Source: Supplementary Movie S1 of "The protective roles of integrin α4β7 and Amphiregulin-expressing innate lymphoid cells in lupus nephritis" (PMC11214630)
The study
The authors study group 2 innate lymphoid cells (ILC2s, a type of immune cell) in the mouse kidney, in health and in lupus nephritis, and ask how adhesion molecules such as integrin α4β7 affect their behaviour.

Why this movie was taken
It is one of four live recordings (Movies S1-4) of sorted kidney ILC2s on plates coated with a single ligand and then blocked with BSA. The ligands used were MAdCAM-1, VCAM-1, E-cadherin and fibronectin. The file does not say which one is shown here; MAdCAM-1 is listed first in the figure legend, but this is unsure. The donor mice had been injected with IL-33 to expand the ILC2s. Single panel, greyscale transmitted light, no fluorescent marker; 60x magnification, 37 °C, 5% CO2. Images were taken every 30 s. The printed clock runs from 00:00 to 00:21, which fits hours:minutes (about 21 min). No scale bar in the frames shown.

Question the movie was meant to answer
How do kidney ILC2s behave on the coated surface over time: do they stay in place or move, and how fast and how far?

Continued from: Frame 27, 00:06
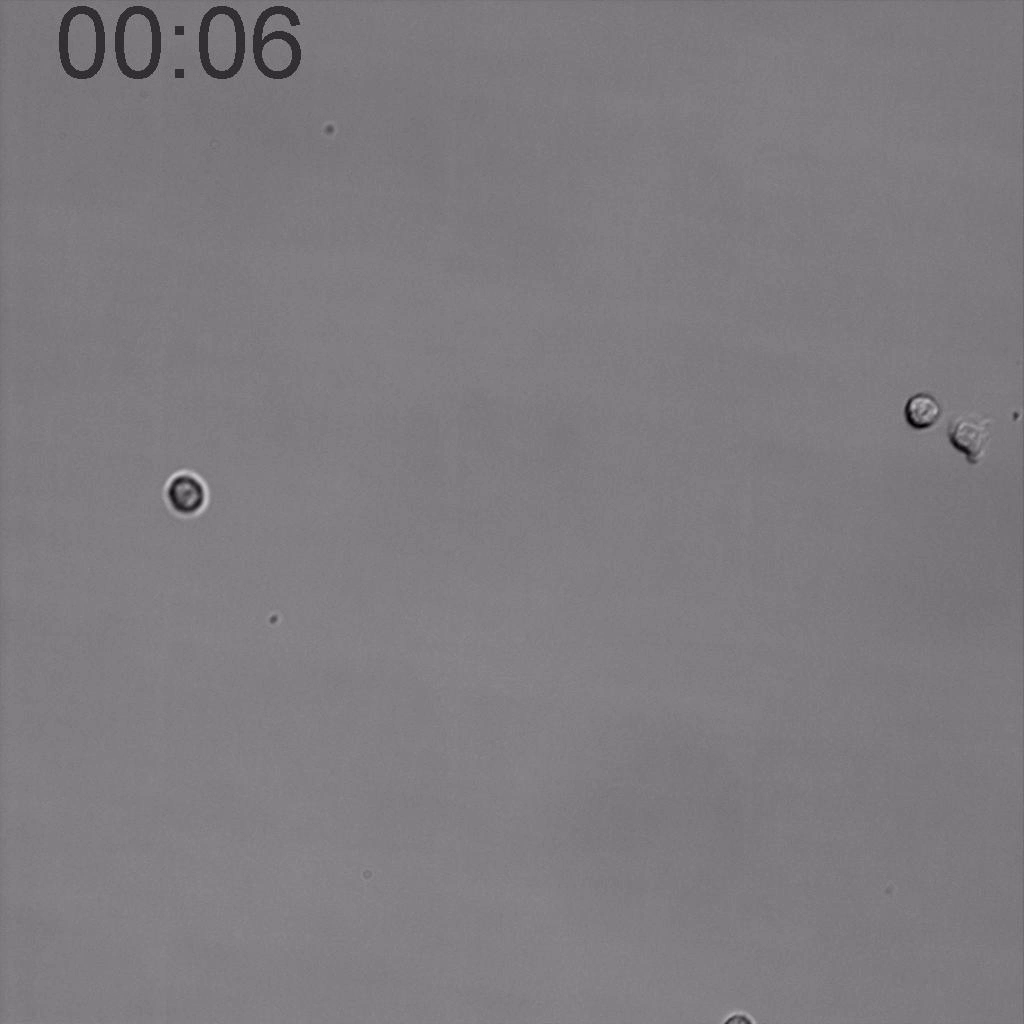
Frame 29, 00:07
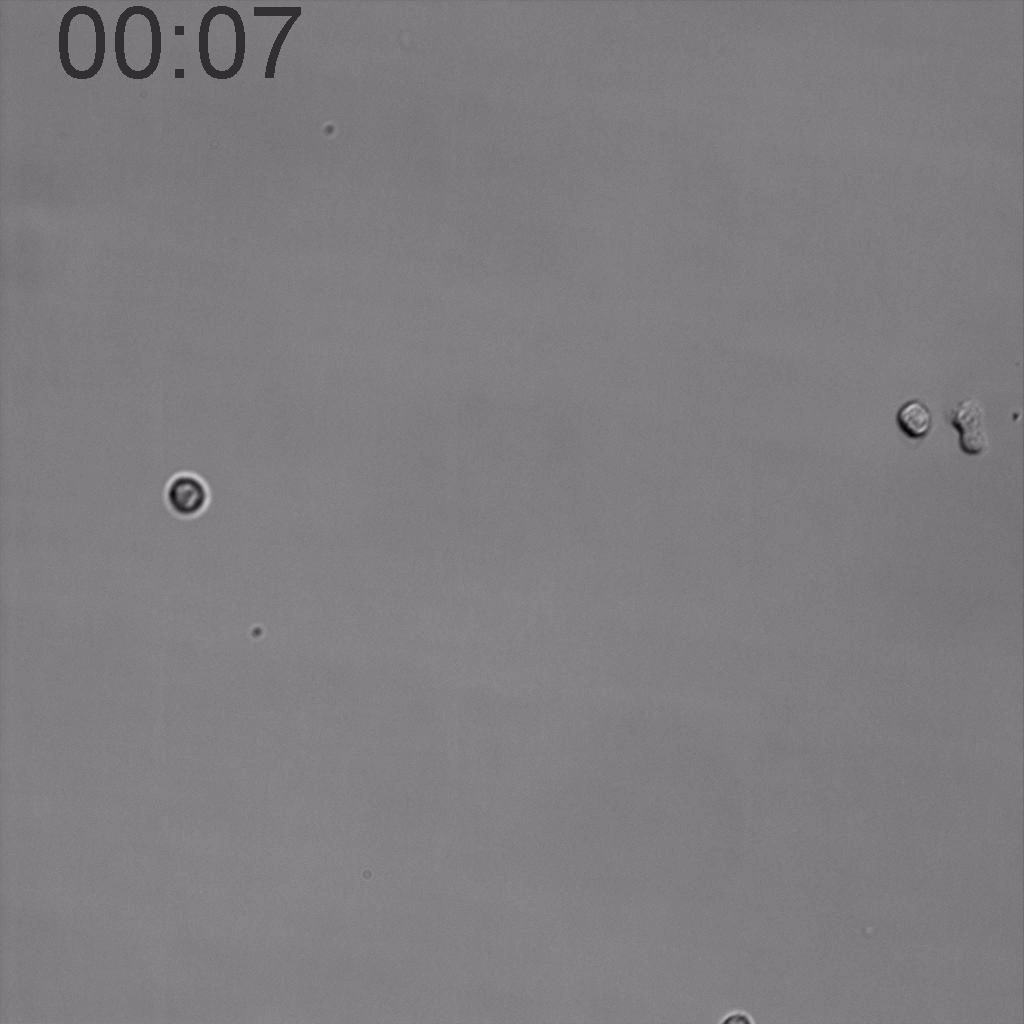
The fourth ILC2 stops closing on its neighbour and changes its axis. In about 30 s it draws in the thin projections on its far side and becomes a two-lobed, waisted body lying across the line between the two cells, with a ragged edge at one end and a smooth, rounded lobe where the knob had been. Actin growth has probably shifted to the ragged end while myosin tension gathers the other into the lobe. The cell's centre moves about a third of a diameter toward the ragged end, against the drift of loose particles, so this looks active.

The first cell becomes slightly angular and also moves about a third of a diameter, leaving the distance between the two unchanged. Its step follows the particle drift and it shows no clear protrusion, so passive displacement is possible. The lost approach weakens the idea of attraction. The smooth cell and the visible edge of the compact cell barely move.

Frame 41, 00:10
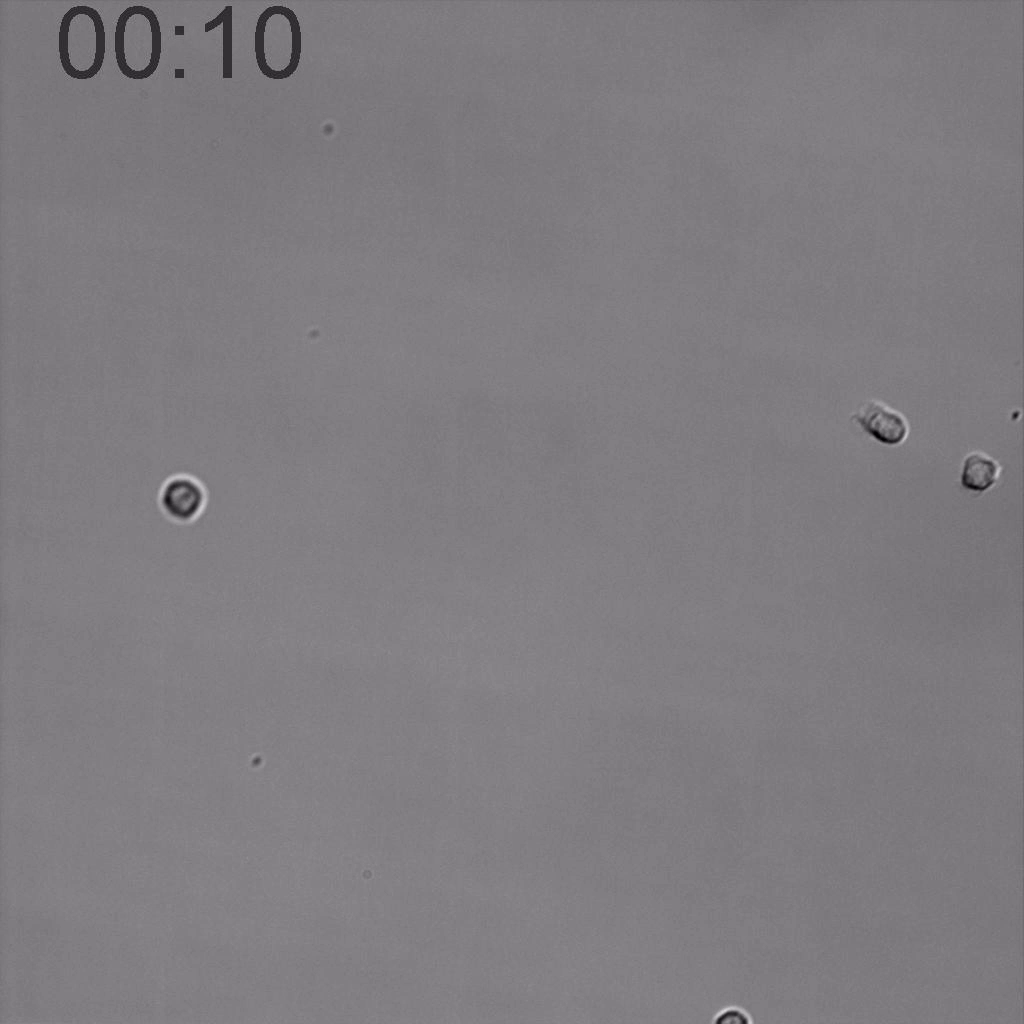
The two neighbouring ILC2s separate, roughly doubling the distance between their centres in about three minutes, which further weakens the idea of attraction. The fourth cell quickly gathers its body into the smooth lobe, leaving the ragged end behind as a shrinking remnant, so I was wrong to call that end its growing front. It advances more than a diameter, pausing midway with a thin projection on its trailing side, probably a retracting tail. Its course matches a distant loose particle's drift, so flow may contribute.

The first cell starts later, stays put for about a minute, then extends a ragged protrusion away from its neighbour, swings it sideways and lengthens behind it, gaining nearly a diameter. Moving across the drift, it makes the stronger case for crawling, probably by actin protrusion, integrin grip and myosin pulling up the rear.

An unattached body sweeps past while all the cells hold, so they are attached, though the ligand's role is untested. The smooth cell hardly moves, but at 00:09 its outline turns pointed on one side, then angular, before it rounds up, so its cortex is still active.

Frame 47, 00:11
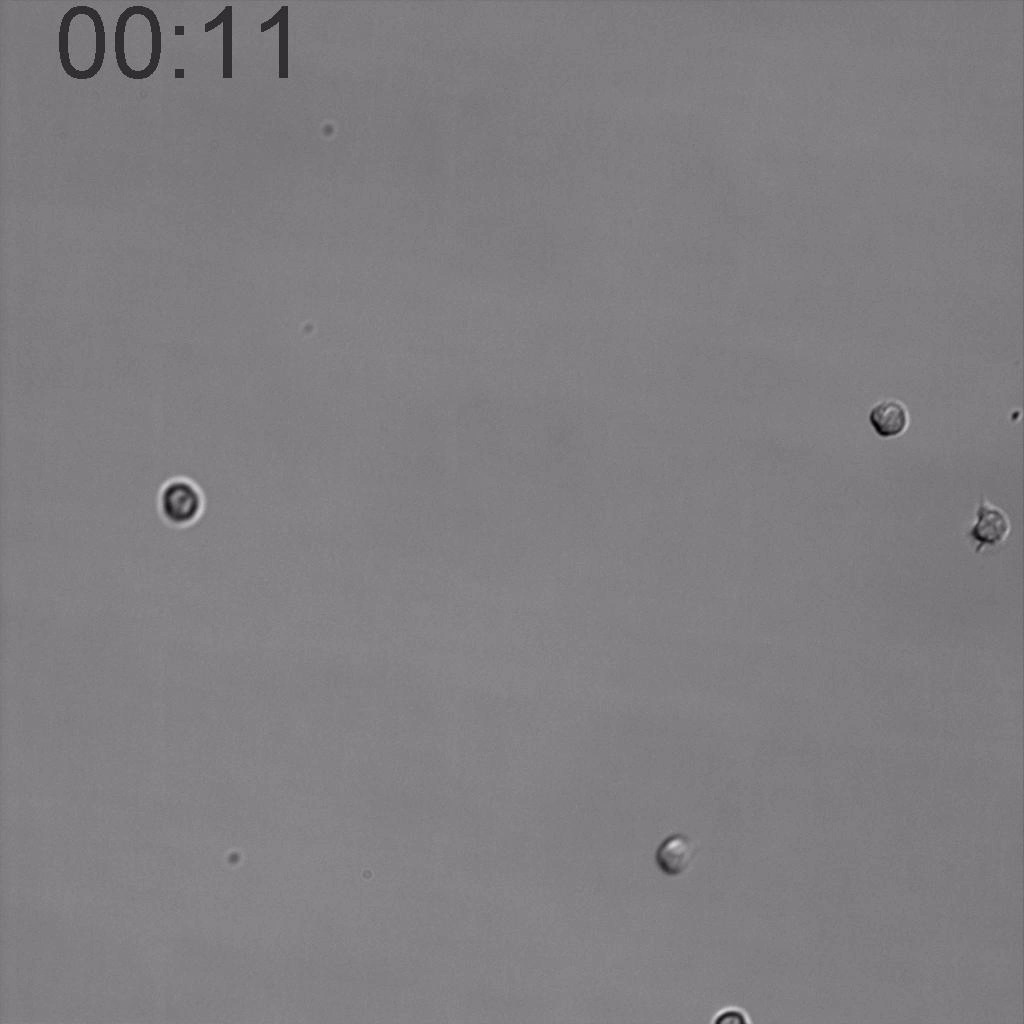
The fourth ILC2 now takes a run of successive steps away from its neighbour, covering nearly one and a half diameters in about 90 s. It first lengthens, then curves its path and shortens, ending with thin spikes mostly at its rear and sides. This sequence suggests repeated actin protrusion and myosin-driven retrieval, with the spikes probably including retraction fibres still stuck to the ligand. If the cell is 7-8 µm wide (a guess without a scale bar), that is about 7 µm/min, plausible for lymphocyte crawling. One loose particle drifts broadly the same way, so flow may help.

The first cell does the opposite: it withdraws its ragged end within about 30 s and rounds up with little net movement, so its earlier advance, which I called the stronger case for crawling, was not sustained.

Out-of-focus bodies drift overhead, and a rounded cell then appears near the focal plane, probably settling from suspension; its attachment is untested. The smooth and compact cells hold.

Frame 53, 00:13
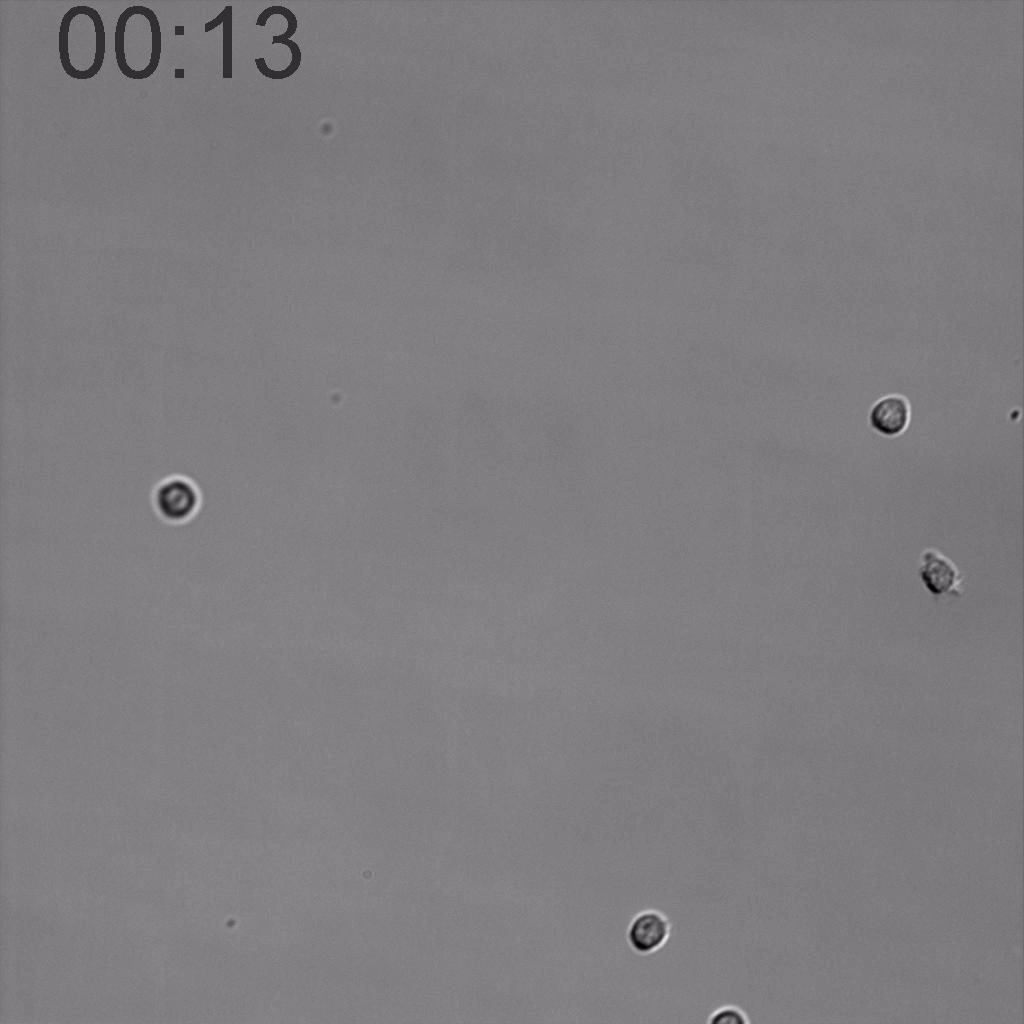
The fourth ILC2 turns from fleeing its neighbour to crawling across that line, covering nearly two diameters in about 90 s on an almost straight path. It steps quickly, slows midway, then steps again, about 9 µm/min with my guessed cell size. A rear knob trails and shrinks, as myosin-driven retrieval of a gripped tail would produce, and the cell ends flattened and ragged across its path. I called its spikes mostly retraction fibres, but some lay on the side it then moved toward, so those were probably exploratory protrusions. Loose particles share only part of its heading.

The newcomer comes into focus with an uneven edge, narrows at its leading end, then rounds up, moving about two diameters. The shape changes suggest a live, active cell. It slows, as a cell gaining grip might, but it travels broadly the way loose particles drift, so weakly held sliding remains possible.

The first cell stays rounded and, like the compact cell, holds its place. The smooth cell also holds, but raises a faint veil at 00:12, on the side where it projected before, and loses it within about 30 s: it probes without travelling.

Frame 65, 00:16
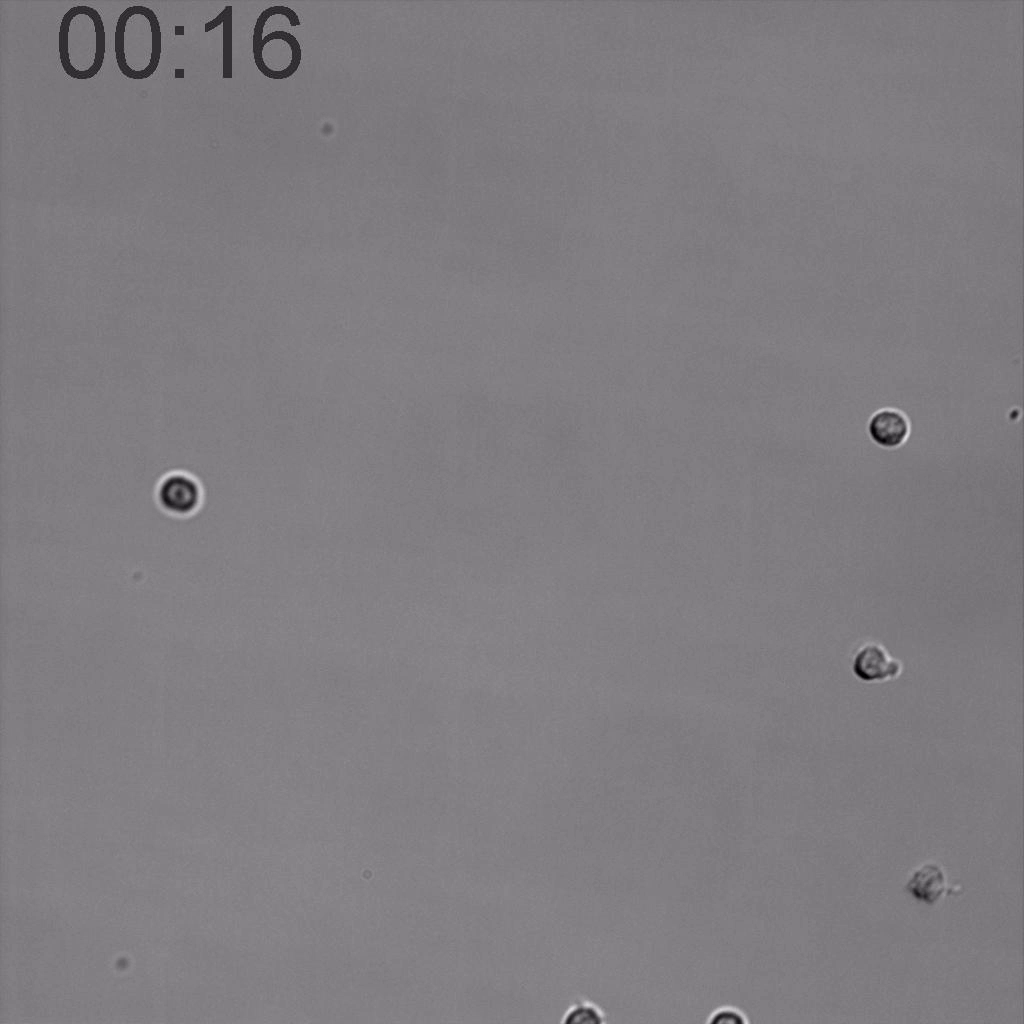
The fourth ILC2 shows its most persistent polarity yet, crawling away from its neighbour for nearly three cell diameters in about three minutes, with pauses. Its knob now stays at the rear and swings round as the cell turns, so it is probably a uropod, a myosin-gathered tail. During one pause the cell spreads into a triangle, then moves off from one ragged corner, probably because competing actin protrusions resolved into one.

The newcomer covers a similar distance, trailing a thin projection early and later extending one forward, which strengthens the case for crawling over sliding.

A ragged cell also appears in focus some five diameters beyond the fourth, probably a blurred body seen 30 s earlier that settled from suspension. It slows over the next 90 s, as a cell gaining grip would, ending flattened with a thin projection behind.

Loose particles share much of these cells' heading, so flow may bias their direction. The first cell probes on different sides in turn, then rounds up almost in place. The compact cell holds, and so does the smooth cell, although its outline turns slightly oval for a time.

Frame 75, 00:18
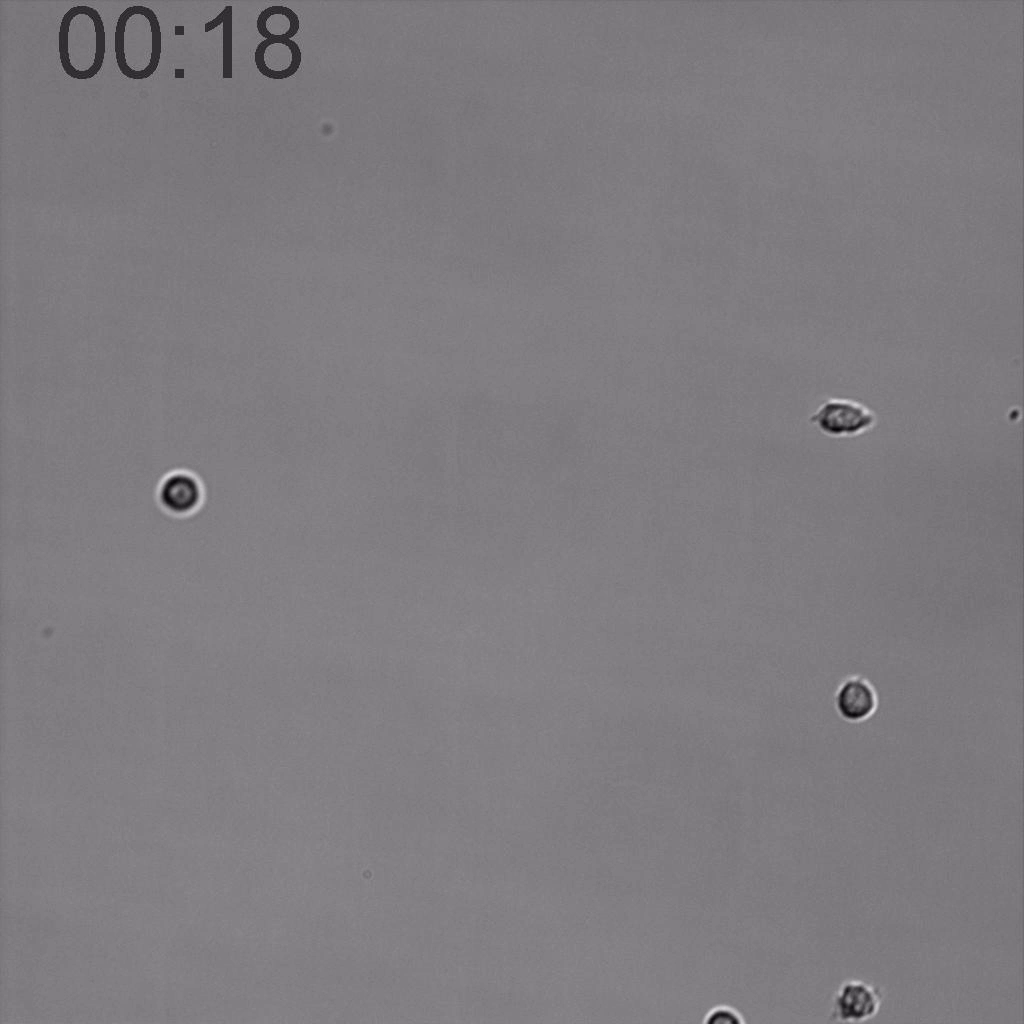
The ILC2s keep switching between travel and rest, each on its own schedule. The first cell stays round for about a minute, then extends a small protrusion, spreads into a triangle and becomes a spindle. It gains just over one diameter toward the protruding side, so actin growth there probably became its front. Loose particles drift broadly that way, but the delayed start and shape change favour active crawling.

The fourth cell does the reverse. A ragged edge appears opposite its rear knob, the cell lengthens and advances about a diameter, then draws in its leading end and rounds up. Its uropod-like polarity was therefore less durable than I implied.

The ragged cell covers more than three and a half diameters on a nearly straight path, in even steps, about 11 µm/min with my guessed cell size. Its heading lies close to the loose particles' general drift, their greater jitter is what Brownian motion gives small bodies, and it carries spikes on both flanks without a settled front. Weakly held sliding explains this run as well as crawling does; its earlier slowing was only temporary. The newcomer leaves view, while the smooth and compact cells hold.

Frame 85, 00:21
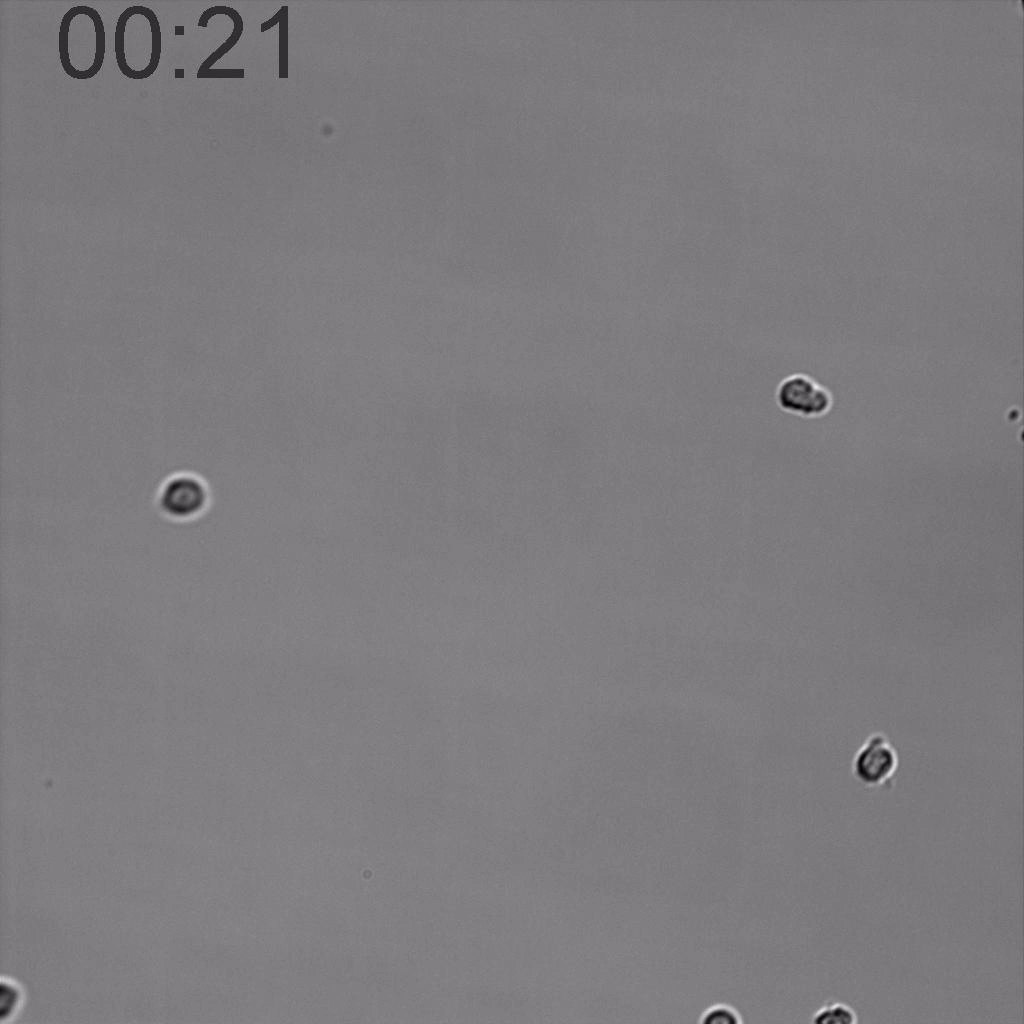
The ILC2s end as they have behaved throughout, in bouts of movement with a front that is repeatedly rebuilt. The first cell abandons its spindle axis: after a pause it raises a thin veil, probably an actin-rich lamella, gathers a knob on the opposite side, and moves just over one diameter before drawing in its ragged front. Its course runs across the loose particles' long-run drift, and slightly against it, so this is probably active.

The fourth cell leaves its rounded state, grows spikes, then covers over a diameter in about the last minute, with a knob re-forming at its rear. Its course partly follows drift. The ragged cell probes near the edge with little net gain, so its long straight run has ended, perhaps because it regained grip.

The smooth cell stays put but turns oval again and dulls, perhaps reshaping, tilting or loosening. Another body enters, its attachment untested.

Overall, this surface permits intermittent crawling with an unstable direction, clearest in the first and fourth cells, while others stay put. Slow flow probably adds to the travel of several. Without an uncoated control, the ligand's contribution is unknown.

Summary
Kidney ILC2s on this ligand moved in short bouts, each cell on its own schedule. In such crawling, actin probably pushes out a front, integrins may supply grip, and myosin gathers the rear. Early on (00:00-00:03) the first cell rounded up and probed with little progress, while the compact cell slid about four diameters along the drift of loose particles, then nearly stopped at the margin. The fourth cell began crawling at about 00:04-00:06, across and partly against that drift, flattening as it approached its neighbour. It turned aside at 00:07, and the two cells then separated. By 00:13 it was ragged and travelling, and until 00:16 it kept a uropod-like rear knob, before rounding and re-polarising by 00:21. The first cell alternated rounded pauses with short advances, ending elongated with a knob of its own. A newcomer and a ragged cell, both probably settled from suspension, also moved several diameters, broadly along the drift. The smooth cell held its place while sending out brief projections. Fronts rarely lasted more than a few minutes.

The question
Partly. Some cells moved and others stayed. The first cell ended about four diameters from its start (00:00 against 00:21). The fourth ended about eight from its 00:03 position, after a longer, bent path (00:06, 00:13, 00:21). If a cell is 7-8 µm wide (a guess), those net distances are roughly 30 and 60 µm, or 1.5 and 3 µm/min, with bursts near 10. For scale, ILC2s in mouse lymphoid tissue average about 4-6 µm/min (PMC8415880). Loose particles jitter but drift slowly one way overall; the compact, newcomer and ragged cells, and the fourth after 00:07, also ended up that way, so flow probably adds to their distances. The first cell's travel ran mostly across it. The smooth cell ended about a third of a diameter away. In two companion movies most cells that could be followed ended within about two diameters of their start; in the third many travelled three to twelve, mostly in one shared direction. The ligands are unconfirmed and no uncoated control is shown, so their effect remains untested.

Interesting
First, fronts reset often, and rear knobs appeared in both long-tracked cells (00:06-00:21). Polarity may be easily lost without a chemical gradient. I am fairly sure of the resetting, less sure the knobs are uropods. Labelling F-actin, myosin and CD44, with ROCK or Arp2/3 inhibitors, would test this.

Second, the smooth cell probed without travelling: it raised a projection at 00:04, turned angular at 00:09 and raised a faint veil at 00:12, yet stayed in place. It could be a firmly held ILC2, or one whose actin is poorly coupled to integrins; a contaminating cell is possible, a dead one unlikely. The probing is clear, its failure to give traction is unexplained. A viability dye, F-actin and talin imaging, and staining for GATA3 and α4β7 afterwards would separate these.

Third, the compact cell slid, then almost stopped (00:00-00:06), and the ragged cell slowed soon after appearing, ran straight along the drift, then stalled (00:14-00:21). Cells may pass back and forth between weak and firm grip. I am unsure, because flow could explain the slides and the compact cell was mostly out of view. Interference reflection microscopy under controlled flow, with and without α4β7 blockade and on BSA alone, would show whether contact growth precedes each stop.

